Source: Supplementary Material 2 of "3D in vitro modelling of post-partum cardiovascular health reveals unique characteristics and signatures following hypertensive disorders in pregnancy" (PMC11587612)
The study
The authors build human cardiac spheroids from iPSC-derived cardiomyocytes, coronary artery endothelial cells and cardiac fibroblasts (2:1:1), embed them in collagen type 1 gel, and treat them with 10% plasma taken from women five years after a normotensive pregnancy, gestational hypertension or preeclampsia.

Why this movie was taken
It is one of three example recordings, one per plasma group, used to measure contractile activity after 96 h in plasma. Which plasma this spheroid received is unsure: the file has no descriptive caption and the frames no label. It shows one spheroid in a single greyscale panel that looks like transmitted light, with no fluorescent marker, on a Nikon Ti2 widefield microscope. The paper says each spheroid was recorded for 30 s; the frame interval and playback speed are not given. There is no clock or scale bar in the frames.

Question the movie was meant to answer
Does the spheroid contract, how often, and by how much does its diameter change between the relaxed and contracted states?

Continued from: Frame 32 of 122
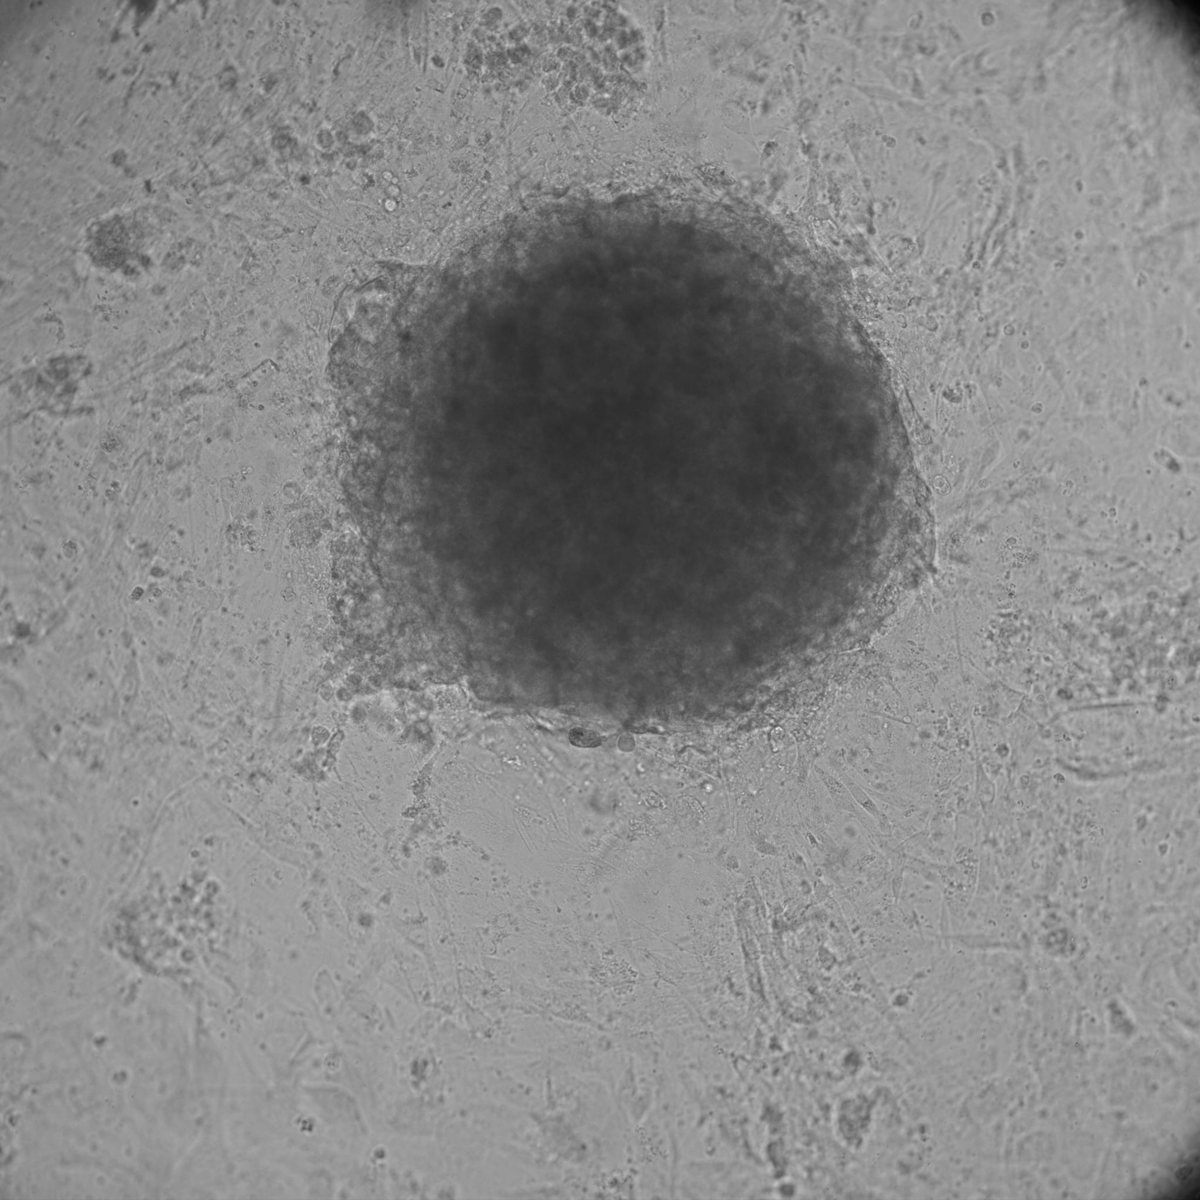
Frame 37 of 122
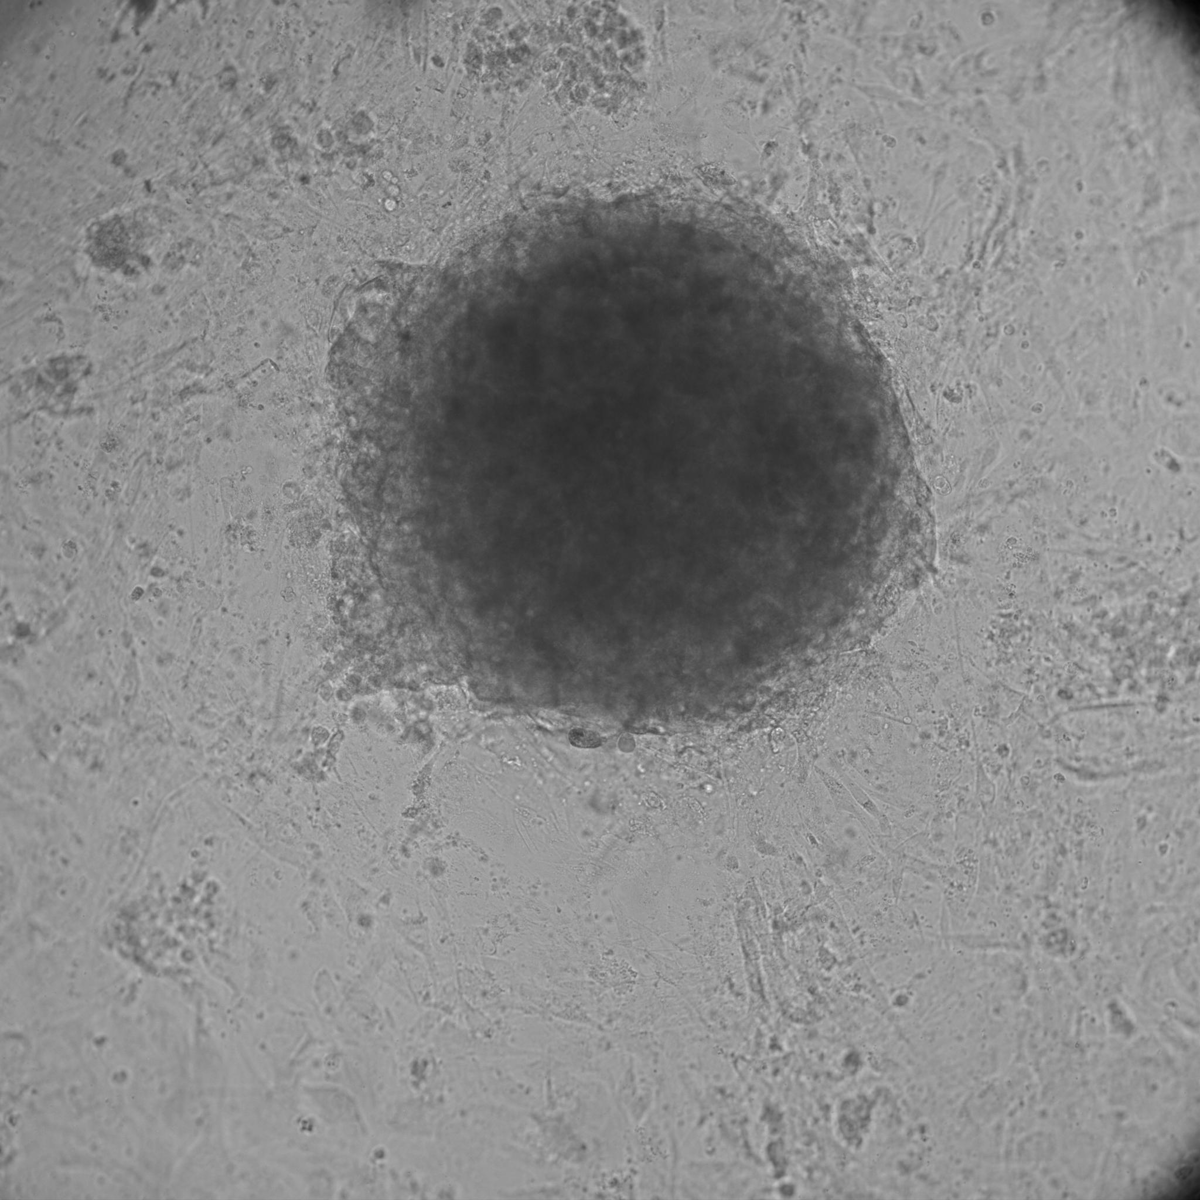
The cardiomyocytes are in diastole. The spheroid's borders, rim cells and the oval cell under the lower border look still and stay sharp from frame 32 through frame 37, which provides the quiet stretch needed to confirm that the fourth beat has relaxed. A very slow outward creep, about 0.2% of the diameter in all, does continue on every side and most on the flank that moves farthest, so the tissue and gel are still releasing a last trace of strain. No local twitching appears in the rim, so there is no sign of cells firing independently of the main rhythm.

Underneath, pacemaker-like cells are probably depolarising slowly toward threshold while calcium stores reload, though neither is visible here.

Frame 37 falls 8 frames after the onset in frame 29, yet shortening has not visibly begun. This does not suggest slowing: frame 12 was also quiet 8 frames after the first onset, and frame 13 was then well into contraction. At a mean interval of 8.3–8.5 frames, the fifth beat is due about now.

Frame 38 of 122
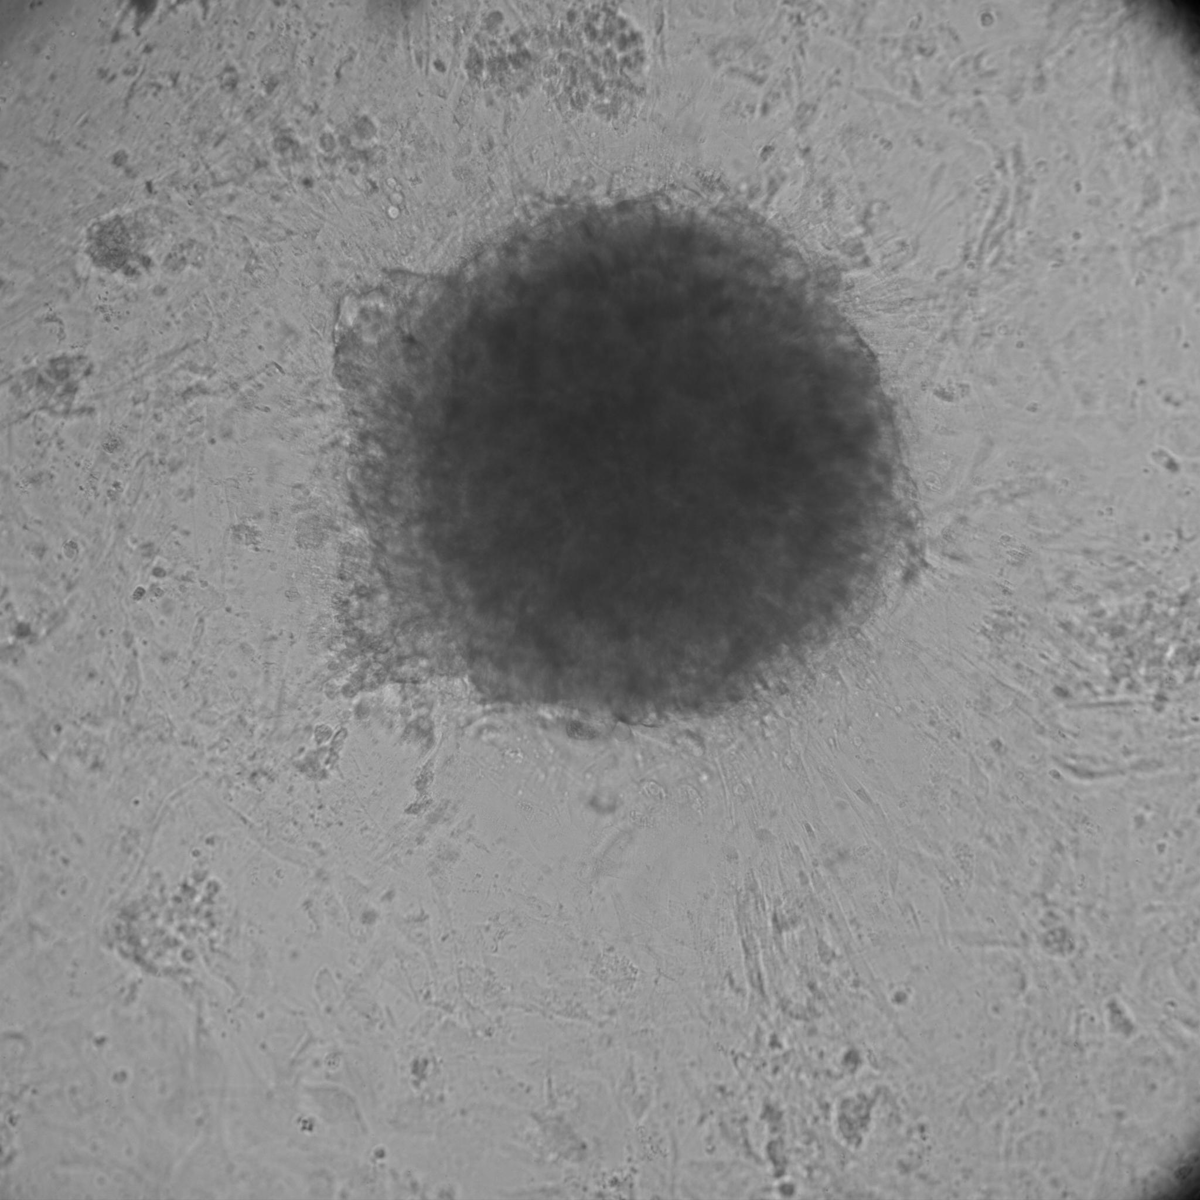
The cardiomyocytes have fired their fifth beat on schedule: both flanks and the lower border move inward within one frame interval. As in frame 13, the exposure takes in most of the shortening, so the rim is heavily streaked. Averaged over it the spheroid narrows by about 2%, while the blur trails run in to roughly 4%. The oval cell beneath the lower border is pulled inward, and radial streaks extend far into the gel beside the flank away from the loose rim while distant clusters stay put, so the muscle is loading its matrix again.

Both flanks are displaced and blurred together, which fits near-simultaneous activation through well-coupled cells. A faint trace of the resting cells survives on the flank away from the loose rim but hardly on the loose flank, so the loose side again seems to have started first, by much less than one frame.

This state closely matches frame 13, three beats and 25 frames earlier, giving about 8.3 frames per beat. If 122 frames span 30 s, that is still about 29 beats per minute, with no clear loss of shortening.

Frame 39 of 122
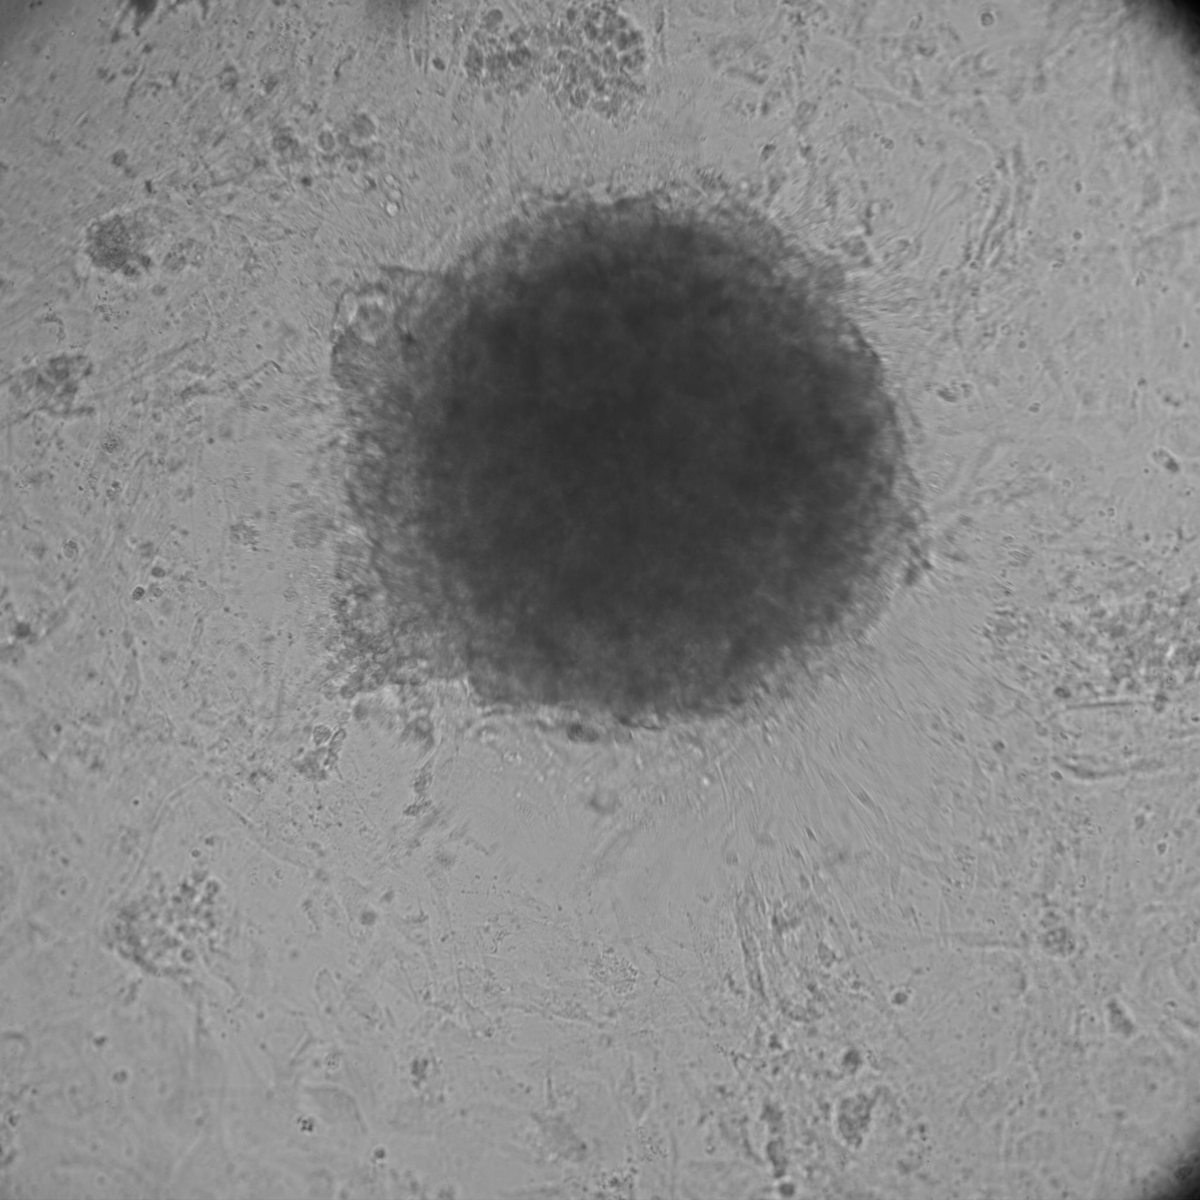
The cardiomyocytes are relaxing from the fifth beat: the loose flank and the border opposite have edged outward since frame 38, widening the spheroid by roughly half a percent averaged over the exposure. The oval cell under the lower border also shifts slightly outward while distant clusters stay put, so this looks like recoil and not drift. Force is presumably falling as calcium is cleared and cross-bridges detach.

Radial streaks run around most of the rim, including the loose flank, and into the gel beside the flank away from it. The rim is about as blurred as in frame 38, so the tissue moved through much of both exposures: inward in the earlier one, outward in this one. Both flanks blur together, so neither is seen to relax ahead of the other.

Frame 39 repeats the phase of frame 14, 25 frames earlier, with similarly small recovery. Beat timing and the start of relaxation therefore look stable; the tissue still has most of its averaged displacement to recover.

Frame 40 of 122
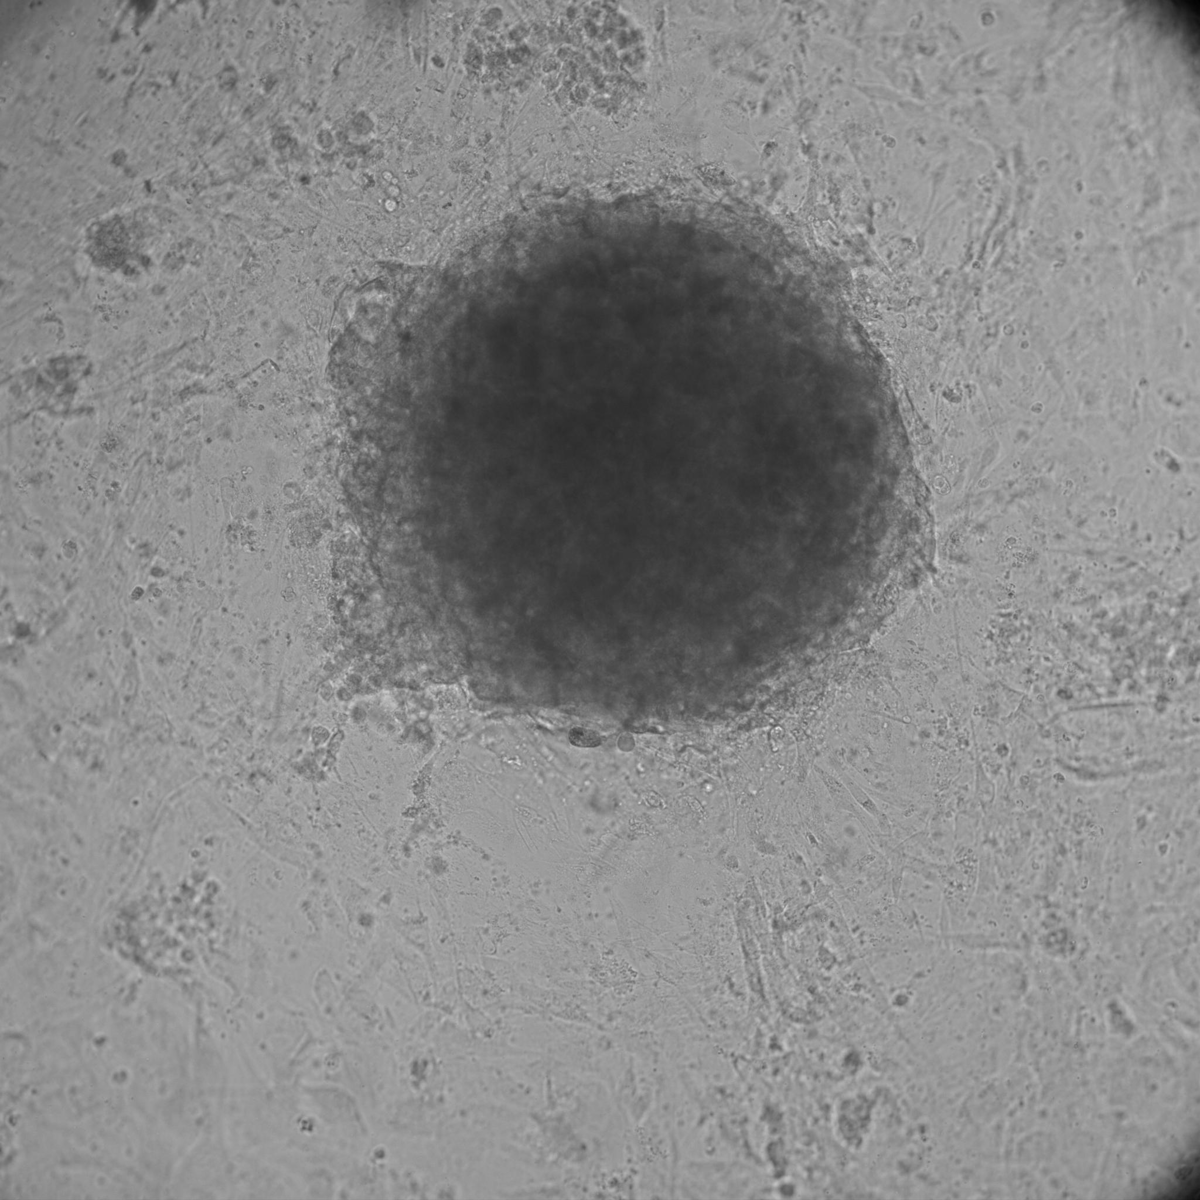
The cardiomyocytes have largely finished relaxing from the fifth beat, with the spheroid at or very near its diastolic size. Both flanks and the lower border move outward, widening the mass by roughly 1.5% since frame 39 and leaving it within about 0.3% of its resting diameter. The oval cell under the lower border travels out too while distant clusters stay put, so tissue and gel are recoiling together as cross-bridges presumably detach.

The flank away from the loose rim again travels farther, most of all along its lower part, yet its cells, including thin elongated ones lying along its edge, are already sharp. Every side has recovered nearly the same share of its displacement since frame 39, as in the other beats. The tissue therefore relaxes in step, and the difference between flanks is one of distance, not of timing.

Frame 40 repeats frame 15, 25 frames earlier, so neither rhythm nor relaxation has visibly drifted over three beats.

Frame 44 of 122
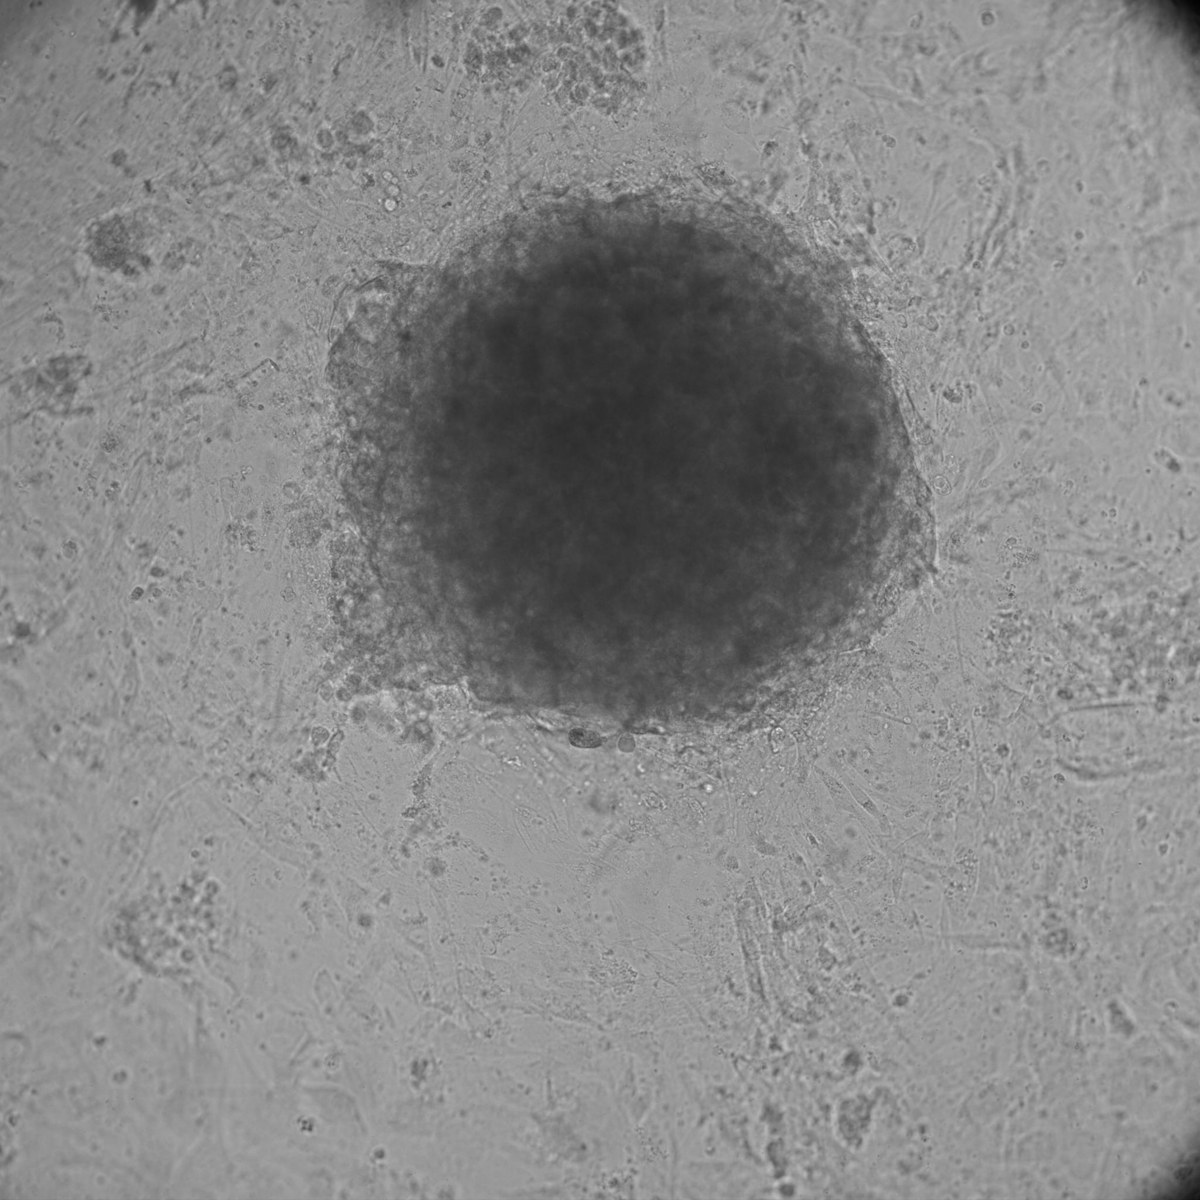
The cardiomyocytes are in diastole after the fifth beat. The spheroid's borders, rim cells and the oval cell under the lower border look still and stay sharp from frame 40 through frame 44. Relaxation was nearly complete by frame 40, but the mass goes on creeping outward by about 0.25% of its diameter, on every side and in the gel just beyond. The same faint creep followed the earlier beats, so each diastole ends with a slow release of the last strain; lingering cross-bridges or viscoelastic recoil of tissue and collagen could each cause it.

No rim region twitches alone, so there is no visible sign of cells firing outside the shared rhythm, though weak activity inside the opaque core would be missed. Calcium is presumably low and pacemaker-like cells are probably drifting toward threshold, neither of which can be seen here.

The pause is expected: at about 8.3 frames per beat, the sixth contraction is due around frame 46.

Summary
In this miniature heart tissue, cardiomyocytes drive a shared spontaneous rhythm. They shorten the whole mass against fibroblasts, endothelial cells and collagen, and recoil follows. The five contractions followed in the notes are first visible at frames 4, 13, 21, 29 and 38. The rhythm then continues to the end of the file: 15 contractions begin in 122 frames, the last in frame 122 itself, with intervals that vary by only about 2%. Each beat moves the tissue for about 2–3 frames (0.5–0.75 s if 122 frames span 30 s). The borders then look still until the next beat, apart from a slow outward creep of about 0.2–0.3% of the diameter. Near-simultaneous inward movement around the rim suggests good gap-junction coupling. Calcium release and myosin pull presumably drive shortening, and SERCA and sodium–calcium exchange presumably allow relaxation, but only their mechanical result is visible. The spheroid regains the same size before every beat, so neither diastolic tension nor permanent deformation visibly builds up.

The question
Largely answered in relative terms. The spheroid clearly contracts: frames 5, 13, 22, 30 and 38 are narrowed, against relaxed frames 1, 12, 28, 37 and 44. The mean interval is 8.4 frames, about 29 beats per minute if the recording evenly covers 30 s. That condition matters: the two companion recordings have 157 and 183 frames, so the three cannot share both a 30 s length and one frame interval. Averaged over an exposure, diameter falls by about 2.5–3% in frames 5, 22 and 30 and about 2% in the heavily blurred frames 13 and 38. This difference comes from when each frame fell within its beat. Blur trails suggest a true peak near 4% in all five beats, though that estimate is rougher. Absolute diameter change needs a scale bar. One spheroid with unsure plasma identity cannot show a plasma effect.

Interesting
First, the flank away from the loose rim moves about one and a half to two times as far as the loose flank, yet both recover in step, with the same share of shortening left at each stage. Muscle may be unevenly distributed, or the gel may anchor one side more firmly. At onset the loose side starts slightly earlier, by about 7% of an exposure, in every beat where onset could be timed. If exposures nearly fill the frame interval, this is around 15 ms. I am confident of the excursion and fairly confident of the lead, but not of its cause: a pacemaker nearer that side or easier early movement of looser tissue would both fit. Fast calcium or voltage imaging, then troponin staining, would separate these.

Second, each beat displaces gel and cells nearly half a diameter beyond the farther-moving flank, then releases them. Collagen fibres may carry cyclic strain to distant fibroblasts. The displacement is fairly sure, the fibre route a guess. Embedded beads, collagen reflectance imaging and myosin inhibition would test it.

Third, elongated cells and clusters lie outside the spheroid, but none visibly twitches alone. They may be migrated fibroblasts, endothelial cells or shed cells lacking contractile activity. Their identity is uncertain; lineage markers and time-lapse over the 96 h would show what they are and when they left.

